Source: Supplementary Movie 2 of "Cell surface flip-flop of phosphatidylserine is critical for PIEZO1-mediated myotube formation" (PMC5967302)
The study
The authors use mouse C2C12 myoblasts, a cell line that can be induced to differentiate into multinucleated muscle cells (myotubes) in culture. They use CRISPR/Cas9 to remove membrane proteins and examine myotube formation. CDC50A is an auxiliary subunit of P4-ATPases, a family that includes enzymes moving phospholipids such as phosphatidylserine from the outer to the inner leaflet of the plasma membrane.

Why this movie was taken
It is the live recording of CDC50A-deficient C2C12 cells; separate movies show wild-type cells and other deficient lines. Cells were grown to confluence and switched to differentiation medium (2% horse serum); filming began 2 days later. Single panel, differential interference contrast (DIC), 20x objective, no fluorescent marker. One frame every 20 min; the printed clock (h:min) runs from 00:00 to 56:00. Scale bar 50 µm.

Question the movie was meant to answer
How do differentiating cells lacking CDC50A behave over time, in their shape, their contacts with neighbours and any multinucleated cells present?

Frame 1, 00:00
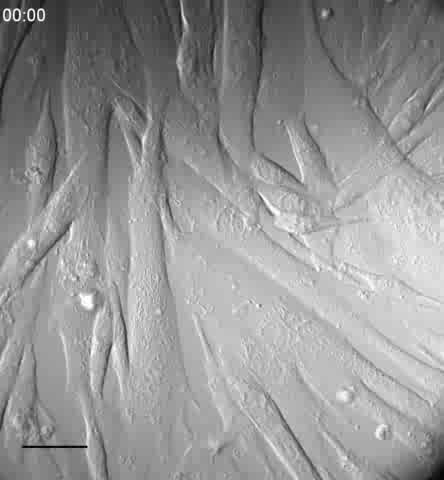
These C2C12 myoblasts are two days into differentiation. In this programme, serum withdrawal stops proliferation, and the cells turn on muscle genes, align, adhere and fuse their plasma membranes. In wild-type cultures, nuclei accumulate in a shared cytoplasm while actomyosin and microtubules keep the syncytium long and narrow.

Phosphatidylserine normally sits in the inner leaflet, and its controlled exposure is known to assist myoblast fusion. P4-ATPases return it inward, and most need CDC50A to leave the ER and function. Without CDC50A, these cells should keep phosphatidylserine exposed, which could alter how readily they fuse or how the membrane signals to the cortex that shapes the myotube. DIC shows neither lipid nor calcium, so the movie tests only the consequences for form and contact.

Elongation and alignment are clearly possible without CDC50A: slender spindle cells lie along much larger neighbours, some pressed against their flanks. Fusion has probably begun too, since the central cell widens to roughly 30–45 µm and carries granular cytoplasm along its length, more than one myoblast would supply, although its nuclei cannot be counted reliably. Other cells are broad and flat with indistinct borders, so lateral shape may already be poorly restrained; a wild-type comparison is needed to judge that.

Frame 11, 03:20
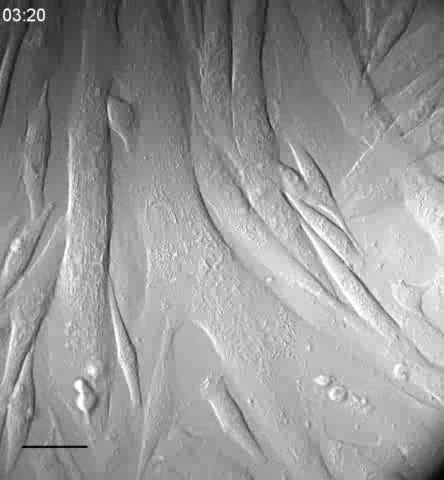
Two large cells appear to have fused, which suggests that loss of CDC50A does not block the membrane-merging step. At about 01:00 the central cell still had an edge against the broad, flat neighbour beside it. By 01:40 that edge was gone, leaving one forked body, and granular cytoplasm then spread across the junction. A bridge that opens within 40 minutes and lets organelles mix fits fusion better than overlap, although DIC cannot prove continuity.

The product is not a simple tube: it is roughly 70 µm wide at the junction. One limb fades by 03:20 while the other stays broad, so cytoplasm is probably being redistributed. Persistent phosphatidylserine exposure may favour such mergers, but this movie alone cannot show that.

The neighbouring myotube instead gains sharp, nearly parallel sides about 30 µm apart, so my earlier suggestion of poor lateral restraint does not apply to every cell. A slender spindle cell lies against its flank without visibly merging, so contact alone is not enough.

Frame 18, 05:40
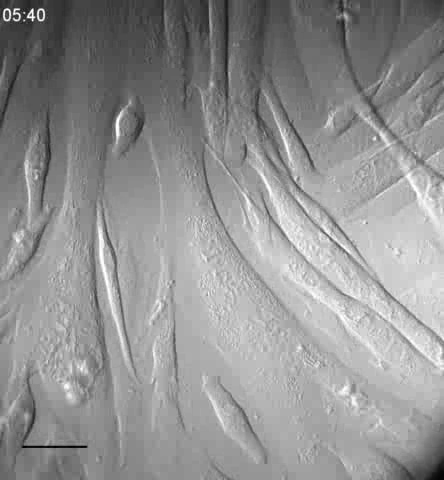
The myotubes are changing shape within hours, so lateral restraint in these CDC50A-deficient cells looks unstable. The myotube I credited with sharp, parallel sides keeps them only briefly: by 05:00 its lower half fans out to roughly 50 µm and granular cytoplasm collects there, while its upper part fades. Local weakening of the actomyosin cortex could let cytoplasm flow into the weak end, though spreading along the substrate or merging with the adjacent spindle cells, whose borders become indistinct, could also widen it.

In the branched group, a gap opens between 04:00 and 05:00 beside a knobby, rounded profile, and by 05:20 only thin strands link the trunk to one limb. This suggests that contractile pulling is thinning or breaking a connection, perhaps only an adhesion. The neighbouring limb becomes broader and granular; fusion with the slender cell on it is possible but unproven.

Several small spindle cells stay separate, including the one beside the flared myotube.

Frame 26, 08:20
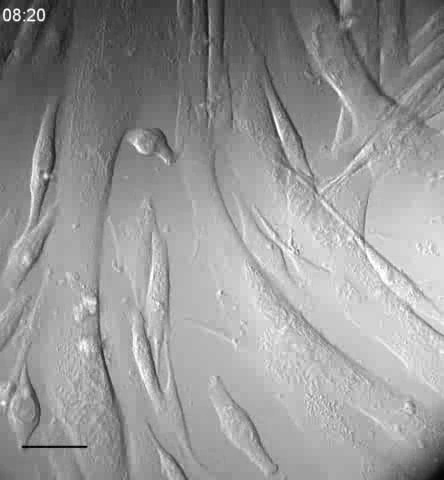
The large cells are moving cytoplasm lengthwise while losing tubular shape elsewhere. In both the branched cell and the flared myotube, the granular mass shifts roughly 60 µm away from the upper trunk in under three hours, leaving smoother cytoplasm behind. Because the flare travels with it, my local-weakening idea for that myotube now looks less likely than bulk flow or whole-cell movement, perhaps driven by uneven cortical contraction.

Among the limbs, the thin strands part by about 06:40 and one limb shows a tapered free end. Two limbs stay distinct until about 07:20, but by 08:00 much of their border has gone, leaving a broad granular sheet with thin remnants. Fusion could explain this, as could cortical collapse and flattening of overlapping cells. A formerly narrow myotube nearby also widens.

One small cell repeatedly rounds and re-extends a process without dividing, probably through unstable adhesion. The spindle cell leaves the flared myotube's flank unfused, so their contact was reversible.

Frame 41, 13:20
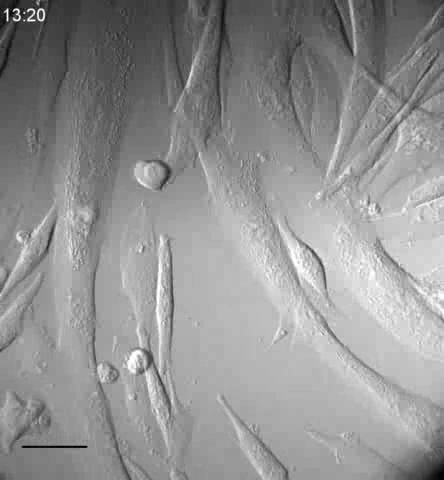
The large CDC50A-deficient cells reverse their lengthwise redistribution, so they can still rebuild narrow regions but do not stabilise them. In the flared myotube, the lower end slims from about 50 to 30 µm, mostly by 10:40, and by 13:20 granular cytoplasm occupies the broad upper trunk. The branched cell's broad sheet also regathers: its lower end narrows while granules collect roughly 90 µm back toward the trunk. Cortical contraction probably squeezes cytoplasm toward slacker regions, although traction or microtubule transport could contribute. The collapse I proposed for that sheet was therefore not lasting.

In the adjacent limb, granular cytoplasm ends up in two masses with a smooth zone between, which could be a thin bridge or a break. By 10:40 a small cell emerges at this limb's ragged edge, then lies unfused against the branched cell. It was probably overlapping, which weakens border loss as evidence for fusion.

The repeatedly rounding cell elongates, then becomes spherical by 13:20, perhaps through detachment or mitotic entry; no division is visible.

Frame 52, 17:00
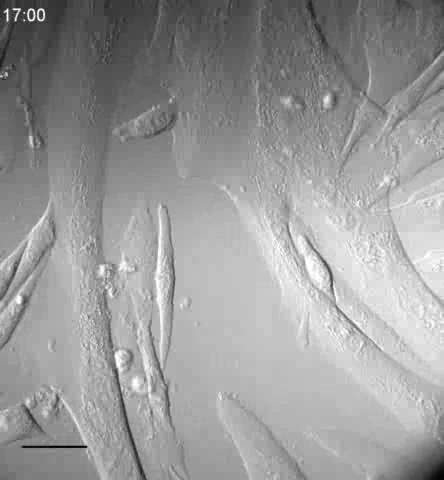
The large CDC50A-deficient cells gather into a shared sheet, so broad connections re-form as readily as narrow ones thin. From about 14:40 the upper trunk spreads across the lens-shaped gap beside it, closing it by about 15:40. By 17:00 granular cytoplasm spans roughly 90 µm and continues into both the branched cell and the adjacent limb, whose smooth zone was therefore more likely a thin bridge than a break. Fusion, refilling of an existing syncytium or flattened overlap could each explain this.

Meanwhile the narrow upper cell withdraws from the branched cell, leaving a blunt, ragged end that flattens, so their apparent junction was probably adhesion or overlap.

In the flared myotube, granules return to the lower end while the upper trunk slims to about 40 µm. This second reversal fits recurring cortical contraction, though the mechanism remains a guess.

The small cell in the fork stays unfused. The spherical cell re-spreads into one spindle without dividing, which favours transient detachment over mitosis.

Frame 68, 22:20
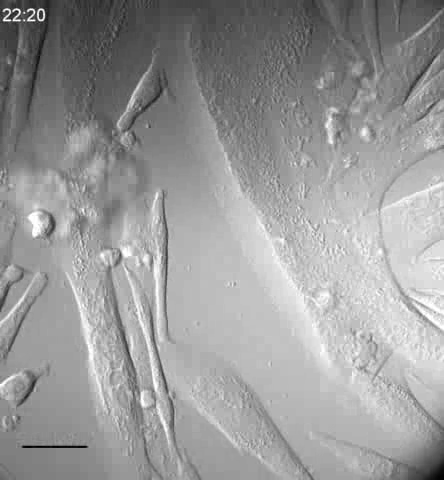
The branched cell and its neighbouring limb consolidate into one very broad sheet, so the shared form seen earlier persists rather than splitting again. The fork closes downward, and granular cytoplasm then spans about 80–120 µm. The small cell in the fork narrows by 18:40, but from 19:20 a rounded profile about 20 µm across stays in the sheet's lower limb until 22:20, with a thin process beside it from 21:00. It was therefore probably covered by the sheet rather than fused into it. The sheet's smooth, inward-curving edge beside the fan of cells suggests cortical tension pulling between adhesions, so contractility is probably not lost, just failing to hold a narrow tube.

The flared myotube shows this on a shorter timescale: its lower part spreads to roughly 45–50 µm by 21:20, then narrows to about 30–35 µm with sharp sides by 22:20, consistent with rapid cortical contraction.

Contacts remain selective. Spindle cells beside that myotube withdraw their tips unfused, while a broad-tipped myotube advances about 60 µm until it touches another spindle cell's tail; merger is not established.

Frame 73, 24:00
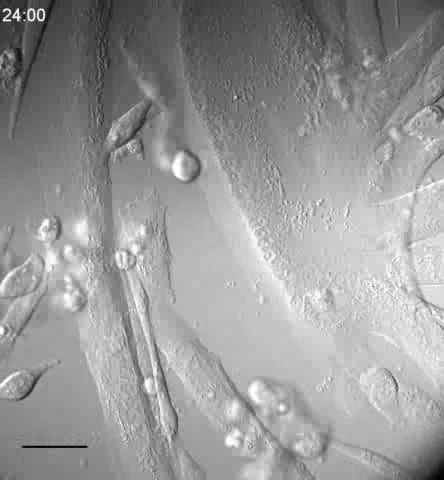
The flared myotube again redistributes its cytoplasm, now narrowing above while it relaxes below: its upper trunk slims to about 25 µm with sharp edges by 24:00, while the lower part re-widens to about 35–45 µm. This exchange within two hours fits shifting cortical tension, so the tight lower shape at 22:20 was transient.

The spindle cell touched by the broad-tipped myotube loses its steep sides within 20 minutes and flattens against a pale, flat cell that already lay beside it. Together they form a granular sheet roughly 30–35 µm wide with no clear border inside it. A new fusion pore with either neighbour could cause this, but so could rapid spreading and overlap; by 24:00 the sheet has a separate-looking pointed end toward the myotube, so fusion remains unproven.

The broad sheet advances its concave edge about 20 µm toward the fan of cells, while granules retreat from its lower limb. There, a rounded cell gains a clear outline by 22:40, exactly where the covered profile lay, then re-spreads into a pear shape. The fork's small cell was therefore almost certainly covered and not fused.

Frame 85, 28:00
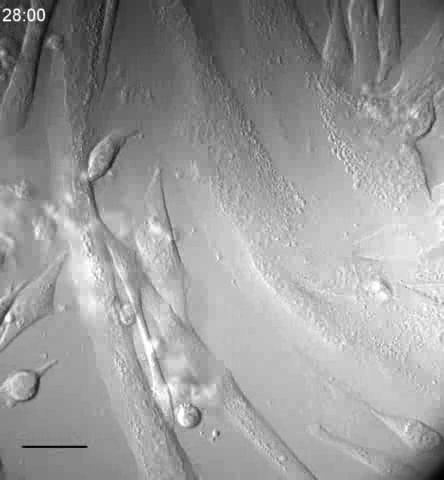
The broad sheet sorts its granular cytoplasm into two territories, so its consolidation was not lasting. Granules first span much of it, but by 28:00 one band follows the trunk and another patch lies beneath the fan of cells, with a smooth zone roughly 50 µm wide between them. Local cortical contraction and flow could sort organelles this way; whether the smooth zone is thin shared cytoplasm or a real separation is unclear. The pear-shaped cell leaves as a tailed spindle, which strengthens the case that it was never fused.

The flared myotube pinches and bends where a small spindle cell stays attached by its tip. Granules clear from this waist by about 25:20 and collect below, probably because it is squeezed or under tension.

The broad-tipped myotube narrows its front and advances it about 40 µm, wedging between the granular cell and the flattened upper end of the slender cell. All three lie so close that their borders are hard to separate. The granular cell gains a pointed upper end and a sharp edge of its own, so its earlier flattening now looks more like spreading than fusion with the myotube.

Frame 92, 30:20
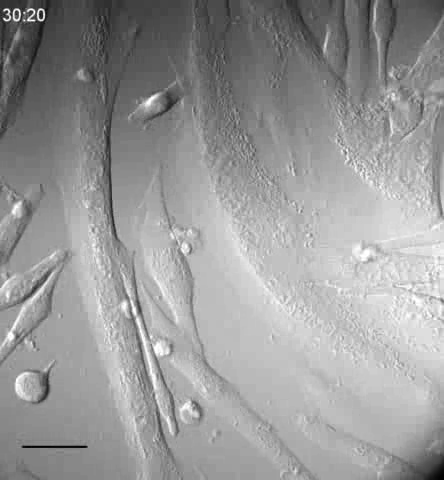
The flared myotube undoes its waist and again becomes a smooth-sided tube, so this CDC50A-deficient cell can still restore tubular form. Its indented flank moves outward by about 15 µm, steadily from about 28:00 to 29:40, and granular cytoplasm now runs through the former constriction. Relaxing local contraction probably lets cytoplasm refill it. The attached spindle cell lets go and is already rounded and free by 29:00, then re-extends toward the branched trunk. Because the flank moves toward that cell's side, starting before it detaches, its pull probably did not cause the waist.

The broad-tipped myotube draws its tip back by roughly 20 µm, and a gap opens by 28:40 between it and the slender cell's flattened upper end, so the two had only lain side by side. The granular cell bulges and tapers onto the myotube's flank, forming a fork; adhesion and fusion both remain possible.

Granules in the broad sheet stay sorted into two territories, with the trunk band now continuing into its lower limb, perhaps through lengthwise transport.

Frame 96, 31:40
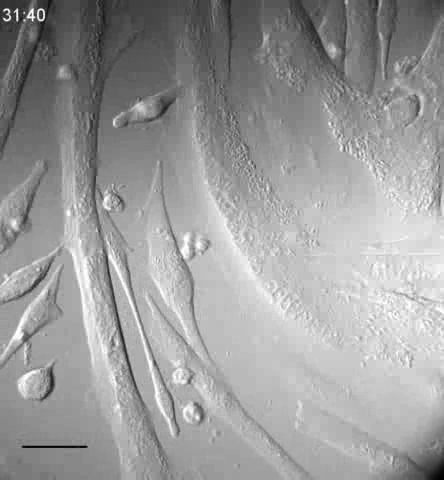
The flared myotube tightens into a narrower, steeper-sided tube while shifting sideways toward the two spindle cells on its far flank. Its mid-portion, with its thin flattened margin, goes from about 40–45 µm to roughly 25 µm wide. The margin's edge is sharp by 31:40, so thin cytoplasm has probably been drawn back into the body by cortical contraction, traction from those cells perhaps helping.

Their contacts look adhesive: the flank forms a small peak where one spindle tip still holds, while the other tip lets go between 31:20 and 31:40. On the opposite flank, the slender cell peels away along most of its length from 30:40, keeping only its upper end close. None has visibly merged.

The granular cell's tail still shows a clear border against the broad-tipped myotube, so their fork now looks more like overlap or adhesion than fusion.

In the broad sheet, the leading end of the trunk band pulls back by only about 20 µm along the lower limb, which stays granular; the two territories persist.

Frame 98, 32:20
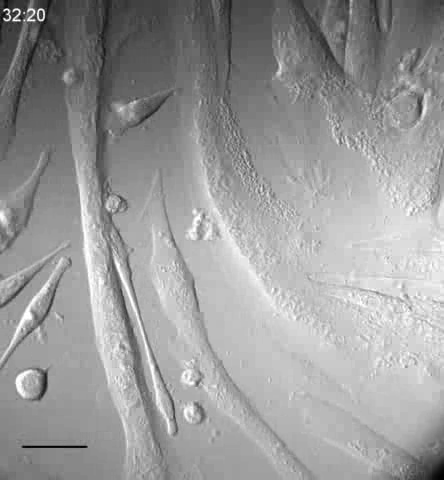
The broad-tipped myotube and the granular cell now look like one body, making fusion more likely than my last note allowed. At 31:40 a clear border separated the myotube's pointed tip from the granular cell's tail. By 32:00 the lower part of that border is lost, with the tip persisting as a thin spur, and by 32:20 the spur is gone and granular cytoplasm runs smoothly from one cell into the other. A widening fusion pore that merges the cortices from the base of the fork upward would fit, but borders in this culture have vanished and returned before, so tip retraction or overlap remains possible.

The flared myotube loses its last spindle-cell contact by 32:00, and that flank moves away by about 10 µm, mostly in the first 20 minutes. This recoil supports local traction through adhesion. Its upper-middle part slims to about 20 µm, and its opposite flank regains contact with the slender cell, which stays distinct.

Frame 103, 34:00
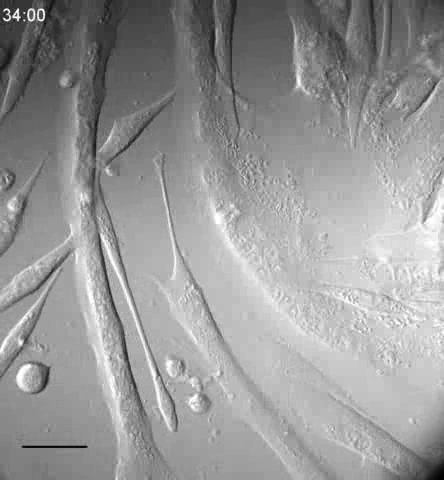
The joined body of the broad-tipped myotube and granular cell draws its cytoplasm away from its upper end. Granules retreat roughly 40 µm, mostly by 33:20, leaving a thin process about 80 µm long that still holds the substrate by a small knob. Cortical contraction probably empties the anchored end. No dividing border returns within the body, which supports fusion, but a short spur re-emerges beside the process and recreates a fork, so overlap remains possible.

The flared myotube spreads a thin margin toward its far-side spindle cells, and by 33:40 one spindle's tip is attached to it again. On the opposite flank, another spindle cell extends its lower end and makes contact around 33:00. The slender cell's lower half peels away. All keep outlines, so contacts re-form without visible fusion.

In the fan, pointed cells emerge as granules below them disperse, so part of that territory was probably overlapping cells rather than one shared cytoplasm.

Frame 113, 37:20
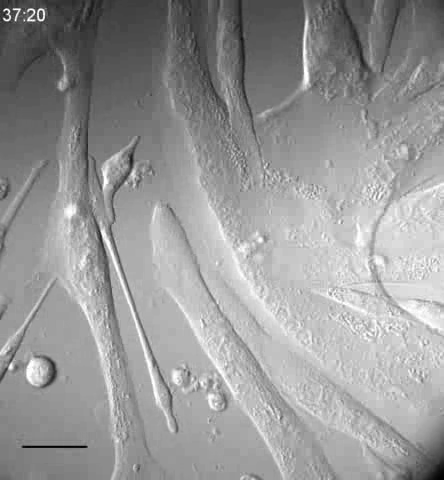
The joined body behaves as one cell at its upper end, which strengthens the case that the broad-tipped myotube and granular cell fused. Through 35:40 it keeps its fork, a spur beside a long anchored process. Between 36:00 and 36:20 the anchored tip lets go and retracts by about 35–40 µm, while thin cytoplasm begins filling the gap. By 36:40 both prongs lie within one smooth end, which broadens to roughly 30–35 µm by 37:20. Failure of the far adhesion probably relieves the tension that kept the process thin, so a protruding margin can rebuild the front across the fork; DIC still cannot prove continuity.

The flared myotube again shifts volume lengthwise: from about 36:20 its middle swells with granular cytoplasm and a thin margin, while the trunk above slims to roughly 20 µm, consistent with uneven cortical contraction. One far-side spindle lets go between 36:20 and 36:40, while the other stays close to the margin.

The spindle bridging toward the branched trunk stretches, then releases its upper end after 36:40 and shortens into a compact body, as expected when adhesion fails under tension. It remains unfused.

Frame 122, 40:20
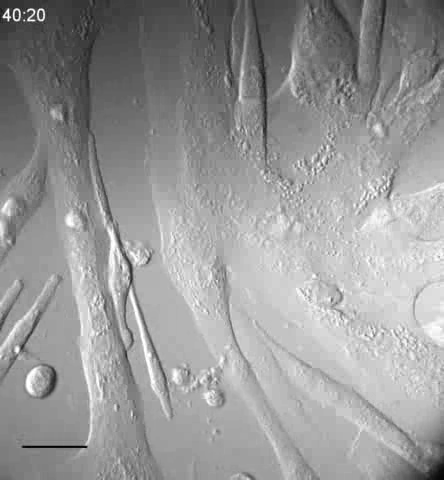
The joined body now appears to be merging with the broad sheet, forming an even wider CDC50A-deficient cell rather than a longer tube. From 37:20 to 39:20 its granular cytoplasm advances about 50 µm into the smooth blunt end, supporting continuity within it, while the sheet's steep flank flattens. Their upper border, still sharp at 39:20, is lost by 40:00, and granular texture then spans both cells, leaving a neck about 20–25 µm wide below. Fusion, with cytoplasm drawn into the flatter sheet, fits this rapid change. Spreading of one cell over the other remains possible, since earlier lost borders have returned.

The flared myotube instead draws in its thin margin by 38:40, and its mid-swelling disperses as the previously narrow trunk above and below widens to about 30–40 µm, consistent with relaxing cortical tension.

The compact spindle migrates roughly 80 µm along the slender cell, apparently using it as a track, yet stays unfused.

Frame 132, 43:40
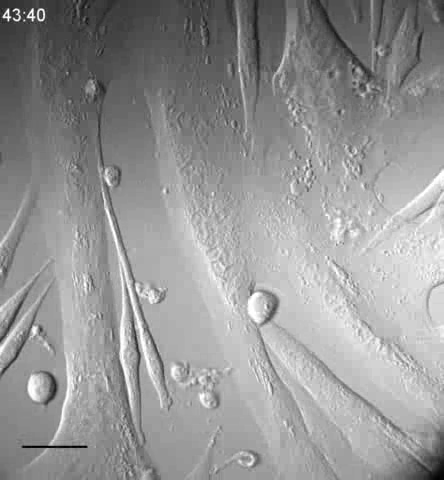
The joined body and broad sheet stay connected while their cytoplasm is re-sorted, which modestly supports fusion. No steep border returns between them by 43:40. Granules draw into a diagonal band along the joined body's flank, leaving a thin, smooth margin outside. From about 42:00 the band also runs through the neck into the lower trunk. Contraction or microtubule transport could concentrate organelles this way, while the margin spreads.

A small cell within the sheet's outline extends processes toward the neck at 41:20, moves about 45 µm and is spherical there by 42:40. It was therefore overlapping rather than fused, and probably rounded as adhesion loosened; it does not divide. By contrast, a flat cell beside the slender cell near the upper trunk swells at 41:20 and is replaced at 41:40 by two round bodies of similar size joined end to end. This looks like division, so some cells may not have left the cell cycle, although blebbing or death is possible because both leave view by 42:00.

The flared myotube loses its tubular lower end, which spreads from roughly 40 to 65 µm while granules in its trunk thin into scattered clusters. This again fits weak lateral restraint. The compact spindle elongates along the slender cell and reaches this myotube's lower flank, but keeps its outline.

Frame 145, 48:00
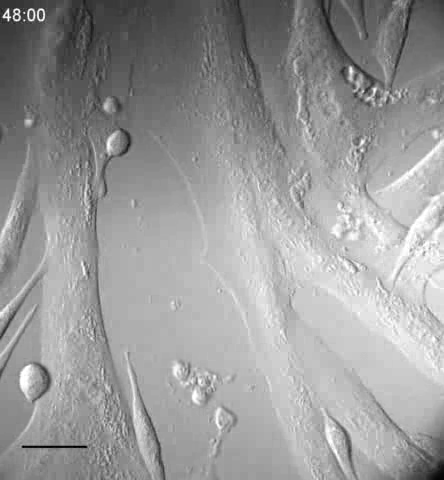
The joined body and broad sheet reorganise into a forked cell, which supports their fusion but not a permanently sheet-like form. By 47:20–48:00 one granular trunk feeds both the lower limb and the limb toward the fan, with smooth edges at the crotch between them. Granules move roughly 30–40 µm away from the outer margin, leaving a thin rim, probably through cortical contraction drawing cytoplasm inward while the edge stays adherent.

From about 46:40 a steep edge separates the upper trunk from the concave-edged region, so part of what I called one sheet may have been another overlapping cell. The slender cell entering beside the trunk loses its tip by 45:00; withdrawal or fusion is possible.

The spherical cell re-spreads by 46:00 and crawls between the limbs, undivided and unfused. Beside the flared myotube, the slender cell collapses upward by 44:20, consistent with sudden release of its lower adhesion, rounds up, then re-extends a short process by 48:00. The compact spindle slides downward, also unfused.

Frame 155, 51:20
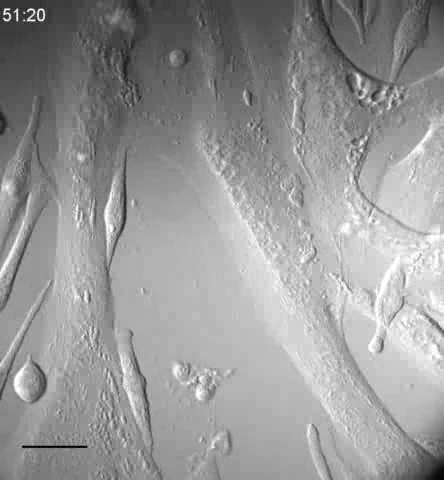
The forked CDC50A-deficient cell resolves into one broad, curved trunk, which shows that it can rebuild a long tube, though about 40–50 µm wide. The two lower limbs draw together and their gap closes by about 48:40–49:00. The granular limb toward the fan then thins, leaving only narrow strands from about 50:20. Cytoplasm probably drained into the contracting lower trunk, but overlapping cells sliding apart would look similar, so the fork was weaker evidence for fusion than I suggested. From about 50:20 the upper trunk also loses its steep edge and granules become sparse there, while a dense, sharply sided band persists below, consistent with lengthwise contraction.

Beside the flared myotube, the rounded slender cell re-spreads as a fan by 48:40–49:00, then polarises into a spindle by 50:20, about 50 µm farther along the flank. Its adhesion and motility machinery clearly recover, yet it keeps its outline. The compact spindle also remains unfused.

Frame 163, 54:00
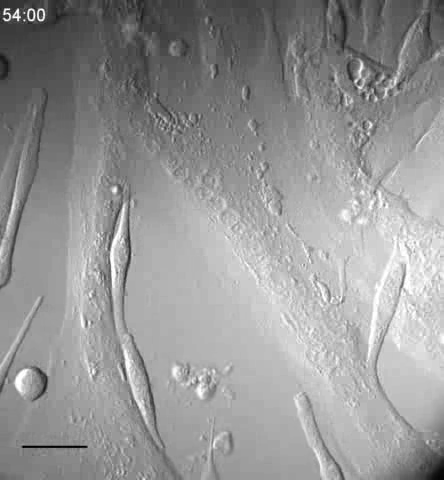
The curved trunk and the flared myotube now form a continuous arch, raising the possibility that these two CDC50A-deficient syncytia have fused. At 51:20 only smooth, thin cytoplasm lay between them. Granules then fill this zone, mostly by 52:40–53:00, while a ragged cluster from the flared myotube's upper trunk moves about 40 µm into the junction. Organelle transfer through a fusion pore would fit, but overlap or drainage through an existing thin bridge remains possible.

The curved trunk's tubular form was again temporary: its sides soften and its lower-middle part widens from about 40 to 60 µm, probably as cortical tension relaxes. A small cell stretches its tip onto this flank by 53:40 without merging.

The flared myotube instead gathers granules into a narrower, curved band, leaving a thin margin behind. A far-side spindle releases it by 52:20, while the slender cell and compact spindle meet end to end by 53:40, still with separate outlines.

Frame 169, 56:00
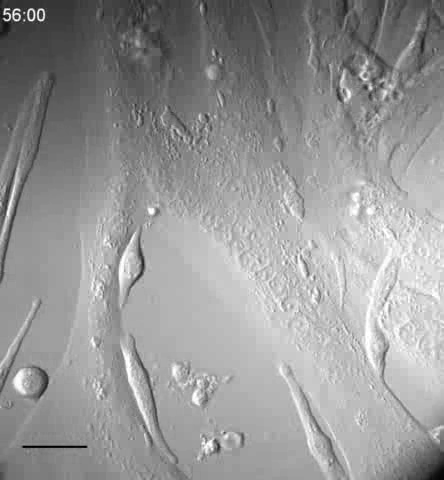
The two large CDC50A-deficient cells hold their arch and broaden it, which modestly strengthens the case for fusion. No steep border returns at the junction, and granular cytoplasm advances roughly 35–40 µm into the crotch by 56:00, although overlap is still possible. From 54:00 onward, at least six ring-shaped profiles about 12 µm across line the curved trunk's inner flank, clearest at 55:00. Their size, spacing and persistence fit nuclei grouped within one large cell, so the trunk is probably multinucleated, although without a nuclear stain they cannot be counted firmly. The trunk stays about 60 µm wide, so this large cell ends the movie as a broad, branched form.

Small cells still attach and let go. The slender cell loses its end-to-end contact between 54:40 and 55:00, recoils into a teardrop while its upper tip holds, then re-extends a lower process by 55:20. That speed fits adhesion failing under cortical tension and rules against fusion with the compact spindle. On the trunk's opposite flank, the small cell moves its body toward its attached tip, probably by actomyosin-driven migration, yet keeps its outline.

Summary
After serum withdrawal, myoblasts normally align and fuse, and the cortex then keeps the syncytium narrow. P4-ATPases that return phosphatidylserine inward mostly need CDC50A, so these cells probably keep it exposed, though DIC cannot show this. At 00:00, the CDC50A-deficient cells are already elongated, aligned and probably partly fused. The large cells then switch repeatedly between tubes and sheets. The flared myotube spreads, slims and bends, and it is a narrow tube at 31:40. The branched cell and its neighbour form a granular sheet by 17:00, which sorts its granules into separate territories by 28:00. The broad-tipped myotube and granular cell probably fuse around 32:00–32:20, then appear to join the sheet by 40:00–40:20. That group forks by 48:00 and becomes a curved trunk by 51:20. By 56:00, it forms a broad arch with the flared myotube, and ring-shaped profiles along the trunk are probably grouped nuclei. Small cells repeatedly attach, release, round up and migrate, most without visibly merging; one near the upper trunk appears to divide at 41:20–41:40. Uneven cortical contraction probably drives the shape changes.

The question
The movie answers the question partly. It clearly shows that cells lacking CDC50A can elongate, align and make reversible contacts, while their large cells do not keep a stable tubular form: compare the tube at 31:40 with the broad bodies at 17:00, 40:20 and 56:00. Apparent mergers at 32:20, 40:20 and 54:00–56:00 suggest that fusion still occurs, but borders that vanished and returned make overlap a real alternative. Multinucleation is likely from cell size and the row of round profiles at 54:00–56:00, yet nuclei cannot be counted firmly. In the separate wild-type recording, which lasts about 23 h, myotubes up to roughly 40–45 µm wide stay straight-sided and none becomes a sheet. The ATP11A- and PIEZO1-deficient recordings both develop sheets well over 100 µm wide. This supports weak lateral restraint as a shared effect of losing the flippase or the channel, but each line has one field, and the wild-type field is much more crowded. Excessive fusion cannot be judged: another group found that early-passage CDC50A-deficient C2C12 cells fuse poorly, with altered actin remodelling, and form large abnormal syncytia only at later passage (PMC10405909).

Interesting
1. Granular cytoplasm moves back and forth along the large cells over hours as their width changes (flared myotube, 08:20–17:00). Alternating cortical contraction could pump it. I am confident of the redistribution, but not its cause. Imaging myosin II and mitochondria, with ROCK or microtubule inhibitors and a PIEZO1 activator, would separate contraction from transport and test for a missing mechanical calcium signal.

2. Many small cells touch large ones for hours yet stay separate (31:40, 40:20, 56:00). One was even covered by the broad sheet from about 19:20 to 22:20 and came out whole. They may be undifferentiated reserve cells or lack fusogens. I am confident that several remain separate, but not of their identity. Staining for Pax7, myogenin and Myomaker, and mixing cells with two cytoplasmic colours, would test this.

3. A small cell near the flared myotube is teardrop-shaped at 28:00, loses its tail by about 33:00, and stays round and about 25 µm across in nearly the same place until 56:00. It briefly puts out short points (35:00, 48:00, 51:20) but does not divide or fragment. Weak adhesion or mitotic arrest could explain it; death is less likely after so long intact. I am sure it is the same cell, but unsure of the cause; phospho-histone H3, caspase and focal-adhesion markers would distinguish them.

